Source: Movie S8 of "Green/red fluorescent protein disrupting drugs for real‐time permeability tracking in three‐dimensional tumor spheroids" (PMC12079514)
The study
The authors grow 3D tumour spheroids from cells expressing fluorescent proteins, add small-molecule anticancer drugs, and follow the fluorescence live by automated microscopy, to ask whether it can be used to study drug penetration.

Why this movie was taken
It is one of three co-culture movies, one per drug; the XML caption gives afatinib, a covalent EGFR inhibitor (no drug name is printed in the frames). The spheroid combines SK-136 mouse liver cancer cells expressing tdTomato (RFP; captioned red, looks orange) and 3T3 fibroblasts expressing ZsGreen (GFP, green), seeded 2:1 and grown for 96 h so that the fibroblasts form a core surrounded by cancer cells. The experiment used 0.03 mg/mL drug. Single panel, LionHeart widefield microscope; the caption lists GFP and brightfield channels, and red is also shown. Printed clock (h:mm:ss) runs from 0:00:00 to 5:29:12; 17 frames, about 20 min apart if evenly spaced. Scale bar 1000 µm.

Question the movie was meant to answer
What happens over time to the red and green signals, and to the spheroid, in the presence of the drug?

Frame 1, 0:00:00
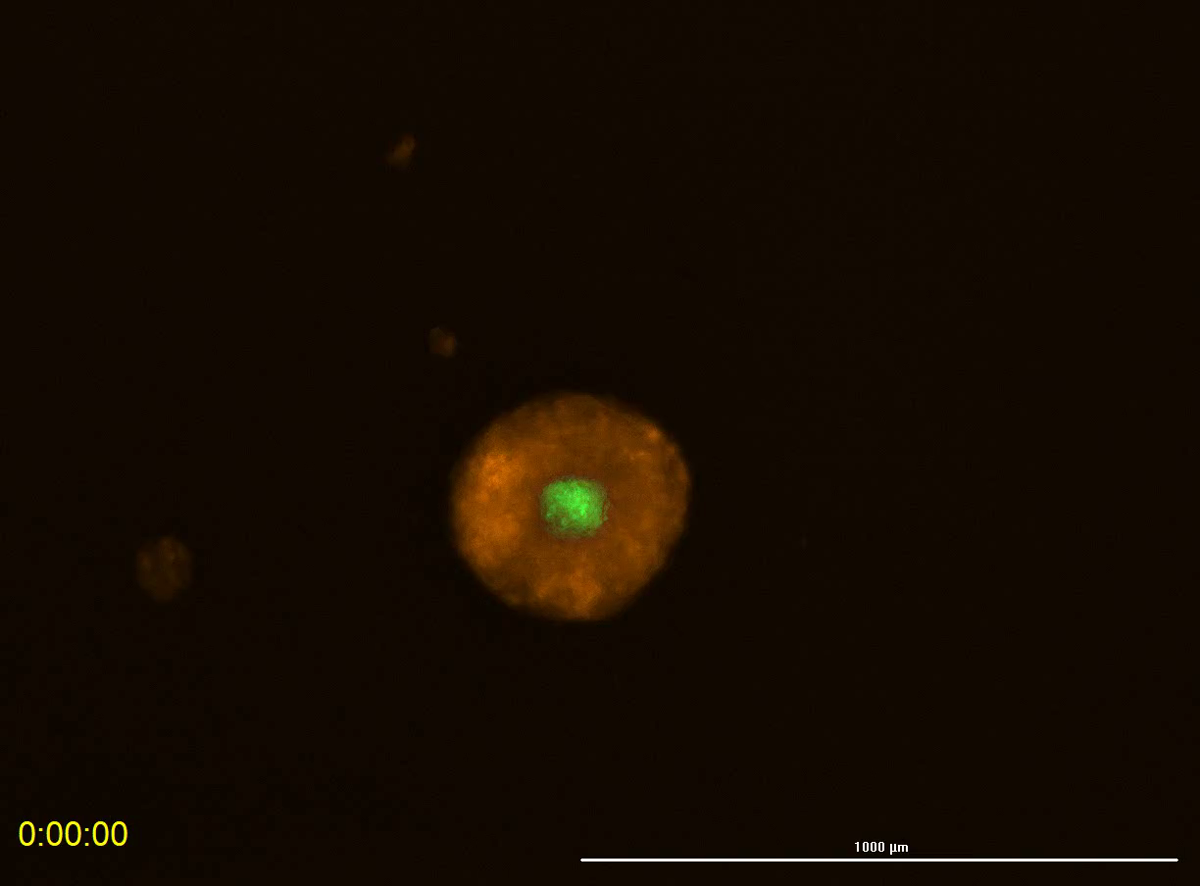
Two cell types have sorted into a layered microtumour: 3T3 fibroblasts expressing ZsGreen form a compact core about 110 µm across, and SK-136 liver cancer cells expressing tdTomato surround it, making a sphere of about 400 µm. In other co-cultures, the more cohesive and contractile population tends to move inward, which probably explains this arrangement. Any drug arriving from the medium must therefore cross roughly 145 µm of cancer cells before reaching the fibroblasts.

Afatinib, the captioned drug, enters cells and covalently blocks the EGFR-family kinases that drive growth and survival signalling; at 0.03 mg/mL (roughly 60 µM) off-target toxicity is also likely. Both reporters are made inside cells and are retained only while membranes hold, so losing tdTomato first and ZsGreen later would fit damage advancing inward. Fading could also come from quenching, bleaching or reduced protein synthesis.

At the start the spheroid looks intact: its margin is smooth, tdTomato fills the shell, and ZsGreen is bright and confined to the core. The patchy tdTomato probably reflects uneven expression or local thickness, since widefield light sums through depth. A few small tdTomato-positive clusters lie outside, cancer cells that never joined or have detached.

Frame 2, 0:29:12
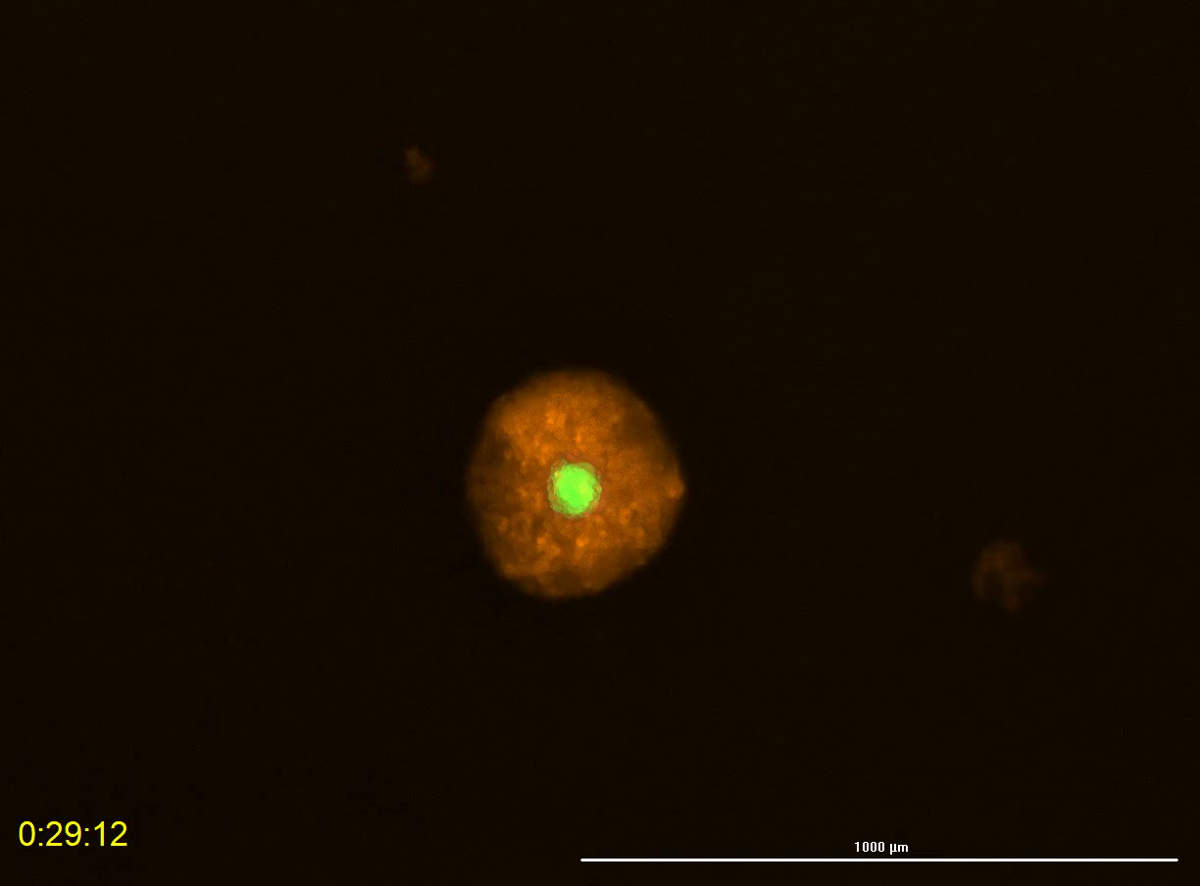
Neither cell population has lost its reporter after half an hour, so the frames give no sign of widespread membrane failure. Total tdTomato is within a few percent of its starting level. In other cells afatinib lowers EGFR phosphorylation (assayed after 12-24 h; PMC4741788), but blocking a kinase would not by itself remove fluorescent protein already made.

The spheroid has probably turned: its tdTomato pattern is rearranged, and the loose clusters have shifted or left the view. Moving medium, perhaps from handling or dosing, would explain this better than cell migration.

Both cell populations also look more compact. The spheroid is about 5% narrower on average, tdTomato around the core is about half as bright again, and the fibroblast core is rounder, about 90 µm across and much brighter. The paper's two companion spheroids, given other drugs, also look smaller and brighter at this time point, so a chance end-on view of an elongated core is not enough. A brief contraction or water loss on dosing, or a shared change in focus or depth, fits better, and this movie cannot separate them. Sharper tdTomato grains, about cell-sized, and a small bulge at the margin could reflect early rounding of cancer cells, but turning or refocusing could also expose them.

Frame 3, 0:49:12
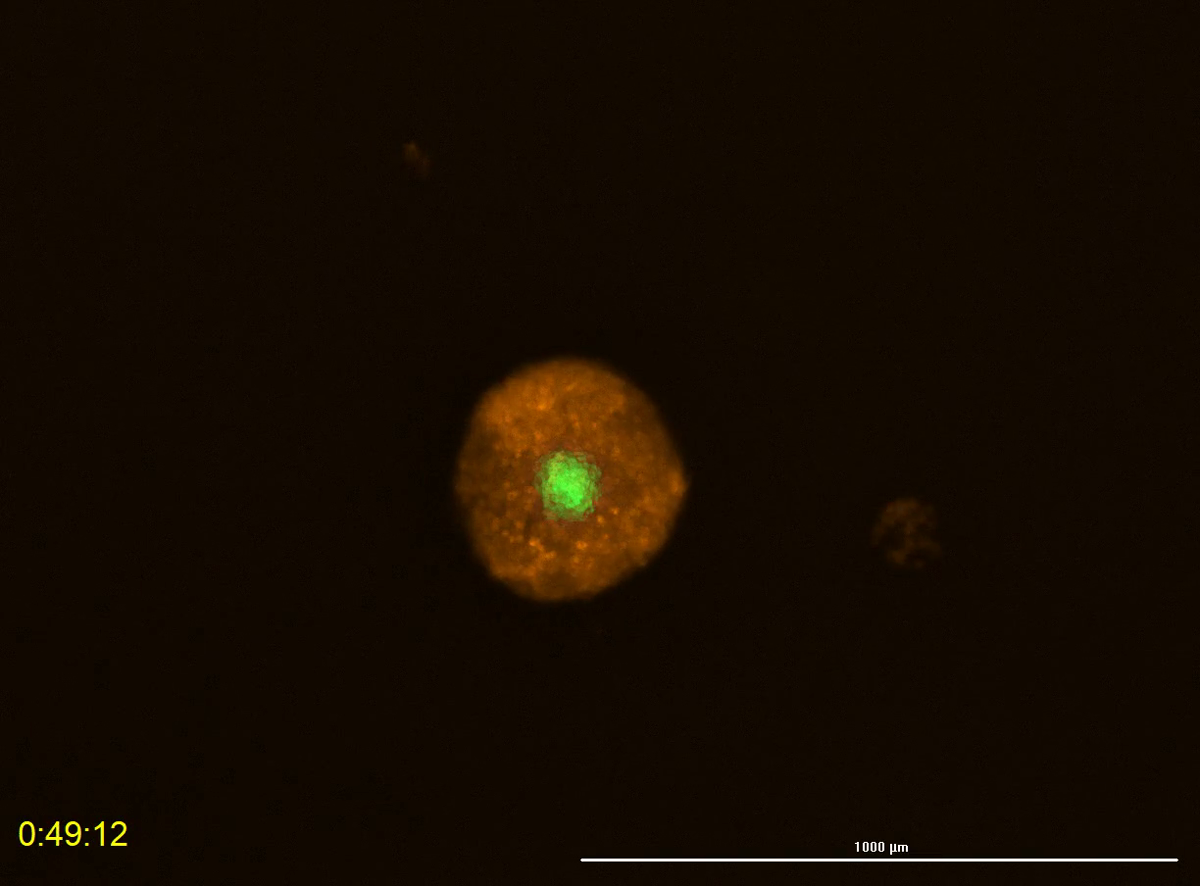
The spheroid has opened out again without losing reporter. The marginal bulge and main tdTomato patches keep their places, but landmarks within the shell lie about 11% farther apart, so this is more than a change at the edge, and rolling cannot easily explain it. The core widens from about 90 to 100-115 µm while its ZsGreen dims in the middle and becomes grainy with a ragged edge. Total ZsGreen does not fall, so the same reporter is spread over a larger area, as if tightly packed fibroblasts were separating or swelling, and leakage is an unlikely cause.

Because both companion spheroids also re-expand in this interval under other drugs, the change probably reflects recovery from dosing or a shared focus or depth shift, rather than an effect specific to afatinib.

A small molecule could plausibly cross the shell in under an hour, but the frames cannot show that drug has reached the core. tdTomato persists throughout the shell, though its cell-sized grains are giving way to finer bright spots, possibly cells rounding or shrinking. There is no clear outside-in loss of signal.

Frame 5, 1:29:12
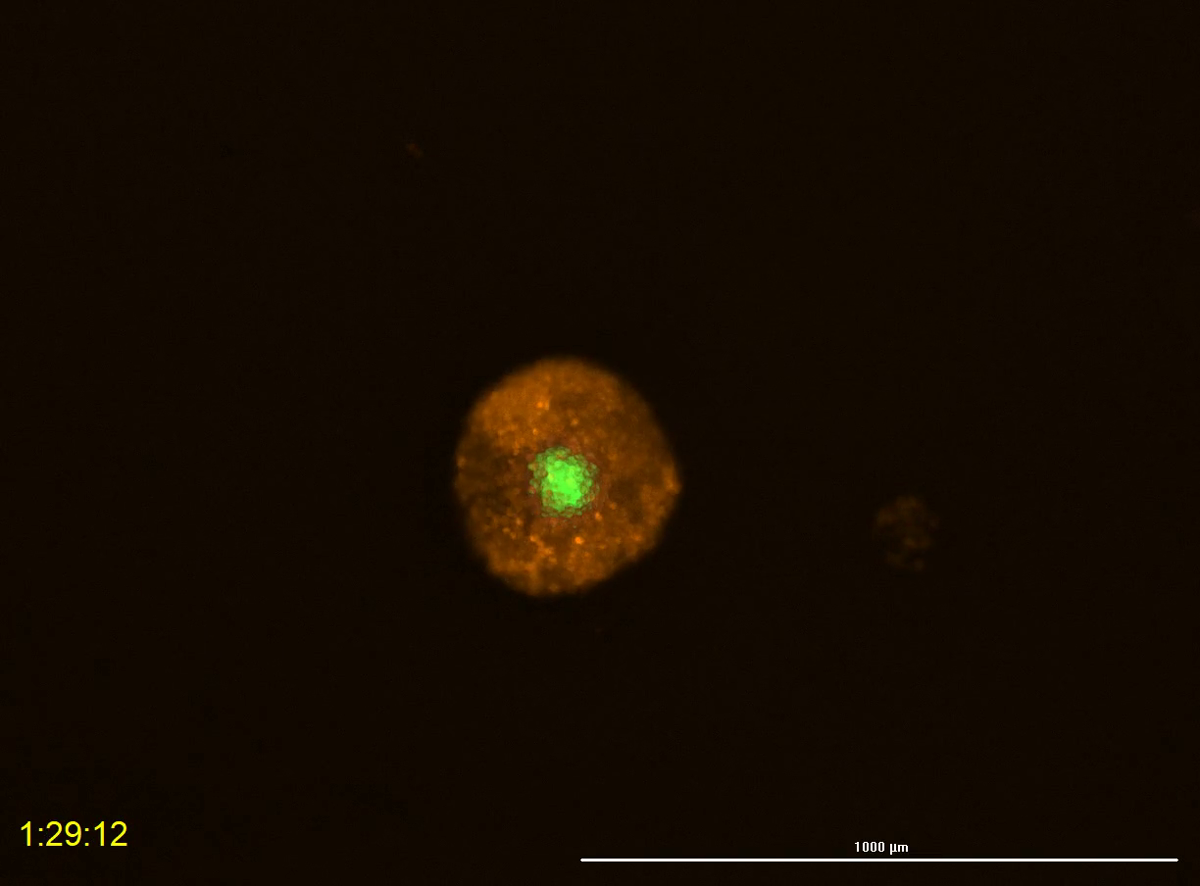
The cancer cells now seem to be losing tdTomato while the fibroblasts keep ZsGreen. Loss is clearest in the loose cancer cell clusters: the larger dims steadily and the smaller has almost vanished. These cells have no tissue shielding them, so drug should reach them fastest, and membrane leakage would fit, though bleaching or drifting out of focus could also dim them. In the shell, dark gaps widen along one flank and near the core while a few bright spots persist, suggesting that individual cancer cells fail at different times; there is still no clean outside-in front.

The fibroblast core stays about 110 µm wide, but its ZsGreen brightens again and resolves into rounded, cell-sized units, perhaps fibroblasts rounding up and loosening their contacts. That recovery makes leakage an unlikely cause of the earlier dimming.

The spheroid is now slightly smaller, about 375 × 400 µm, so the earlier swelling did not continue and may have been partly focus.

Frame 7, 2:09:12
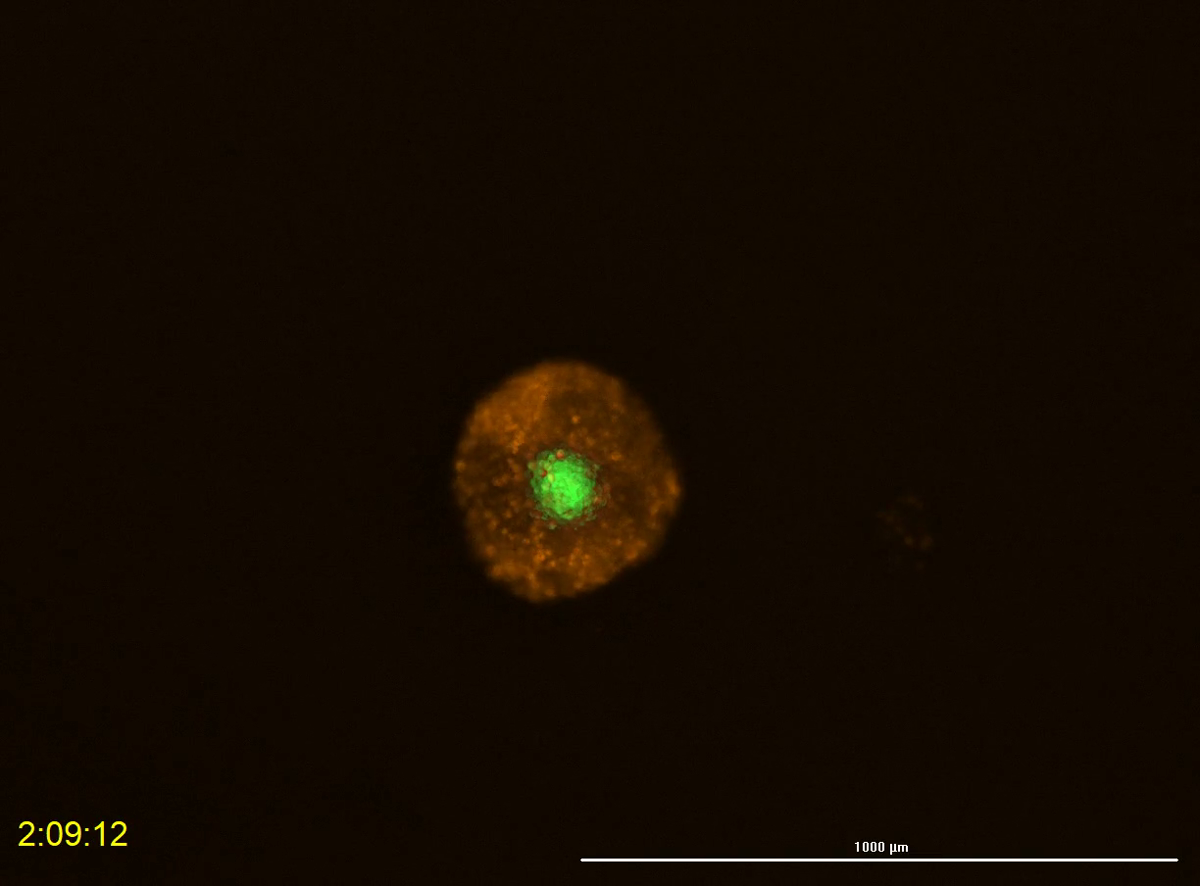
The cancer cells keep losing tdTomato while the fibroblasts still hold ZsGreen. The larger loose cluster is now barely detectable and the smaller one has gone, whereas the shell dims more slowly, as expected if exposed cells take up drug fastest and fail first; thin clusters could also simply fade below detection sooner.

Within the shell, loss is deepest around the core, where dim areas widen and merge, while the margin and one flank keep more signal. That argues against a simple outside-in front. Inner cancer cells may be more vulnerable, perhaps because they were already short of oxygen or nutrients, but uneven labelling and summed depth could produce a similar pattern.

Fibroblasts at the core's edge look rounded and dimmer than those in its middle, so their contacts may be loosening, though the edge is also thinner. A few round tdTomato-positive cells now stand out there, probably unmasked as their neighbours fade. The spheroid remains about 375 × 400 µm, so its cells are losing reporter without the mass falling apart.

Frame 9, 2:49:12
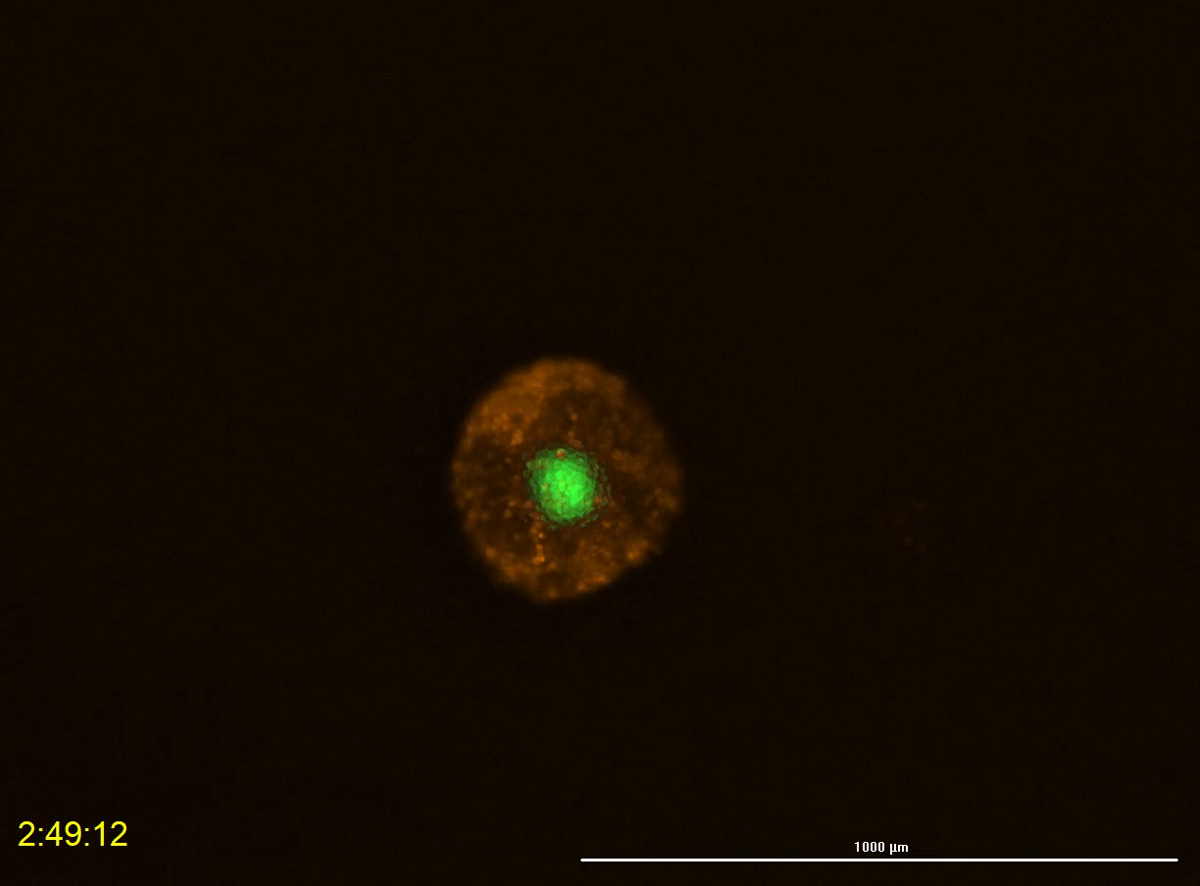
The cancer cells go on losing tdTomato, apparently one by one, while the fibroblast core keeps its ZsGreen. Bright cancer cells in the shell and beside the core fade at different times: most have dimmed, but one at the core's edge and a short string nearby persist. Bleaching alone should dim neighbours by similar proportions, so this unevenness better fits individual membranes failing, though focus could contribute. Shell dimming now also reaches the flank that carried the marginal bulge, and the loose cluster is almost gone.

The core's bright middle holds steady, but its fringe of dim, rounded fibroblasts spreads slightly, to about 130 µm across. These cells may be loosening outward, or becoming easier to see as overlying tdTomato fades. Retained ZsGreen does not prove that drug is absent: ZsGreen forms tetramers of roughly 100 kDa, against about 54 kDa for tdTomato, so it could leak more slowly, and fibroblasts may simply tolerate the drug better. The spheroid's size is essentially unchanged, so cell adhesion or matrix probably still holds the mass together.

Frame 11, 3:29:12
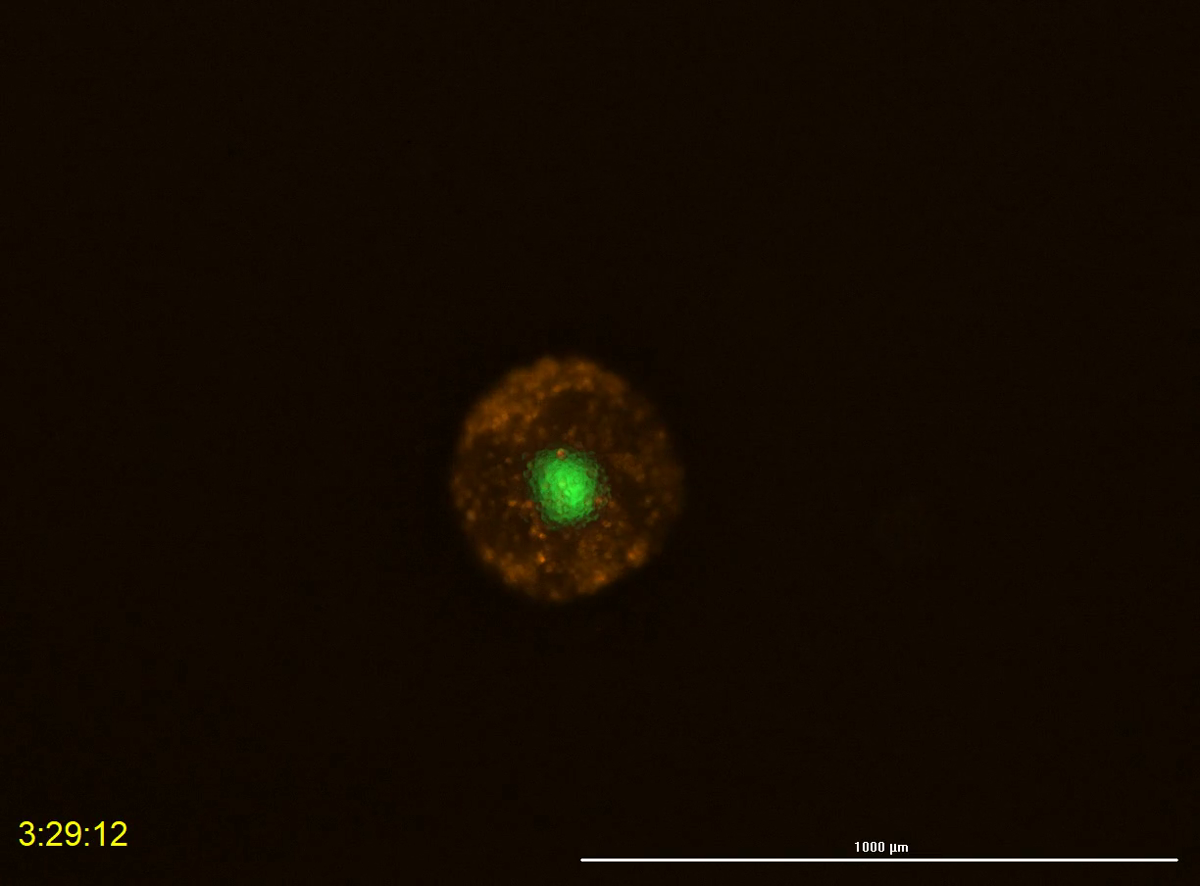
The cancer cells go on losing tdTomato at about the same pace, and the fibroblast core now begins to lose ZsGreen. Between core and margin, the diffuse tdTomato haze thins and dark areas join up, most clearly beside the brighter flank and on the dimmer side. What remains is increasingly separate, cell-sized spots, as expected if most cancer cells have leaked or shut down while a minority still hold reporter. Those spots have kept almost all their contrast at the margin, but have lost about a third of it beside the core since 1:29, so inner cells are still failing first. The string of bright cells near the core is breaking up, but the round cell at the core's edge persists.

The loose cluster has lost its last bright cells, leaving a very faint, smooth disc. That is what stepwise loss from single cells should leave, with a residue or autofluorescence across the remnant.

The core keeps its width and dim fringe, but it dims by nearly a tenth, mostly in the last 20 minutes, and individual rounded fibroblasts stand out more evenly. Early leakage, reduced synthesis, focus or bleaching could explain it.

The margin looks bumpier, perhaps because surface cells are rounding up, yet the spheroid's size holds: its cells are losing reporter without visibly detaching.

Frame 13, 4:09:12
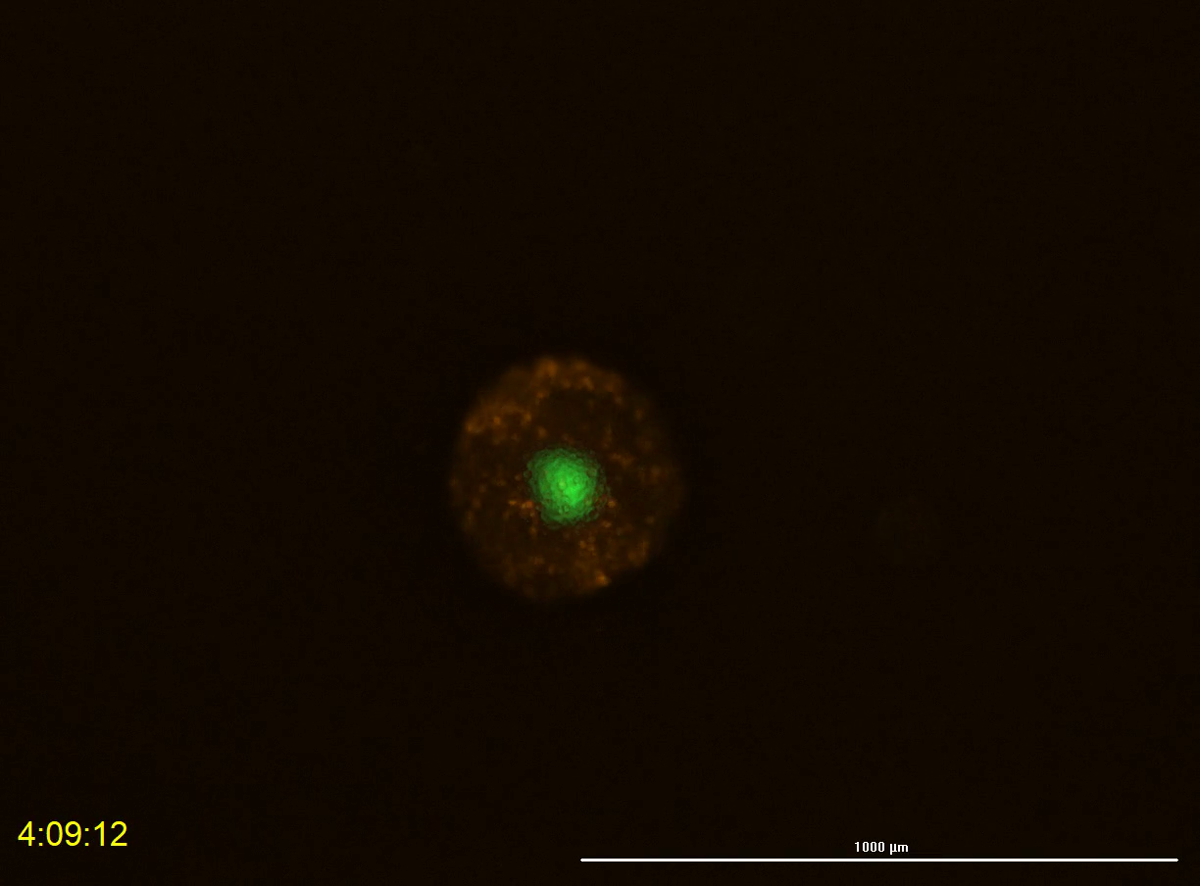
The cancer cells are losing tdTomato faster, abruptly as well as gradually, and the margin, which had been fading slowly, now loses it fastest. Total tdTomato drops by more than a third in 40 minutes, and cell-sized spots at the margin and mid-shell lose about half their contrast, against about a quarter beside the core. This reverses the earlier inner-first order. The round cell at the core's edge, steady for more than an hour, still glows at 3:49 but is gone by 4:09, as is the brightest cell below the core. Loss within 20 minutes, while fibroblasts beside that round cell remain distinct, fits membrane rupture better than bleaching, though it could have slipped away or out of focus. A bright spot newly prominent near the margin is more likely a cell rounding or coming into focus than fresh synthesis.

The fibroblast core dims by a further seventh or so, across both steps, which strengthens the case for real ZsGreen decline; slow leakage, reduced synthesis or bleaching could all contribute. Its rounded cells and roughly 125-130 µm width persist, so most fibroblasts still hold reporter. The spheroid keeps its overall size despite its failing shell.

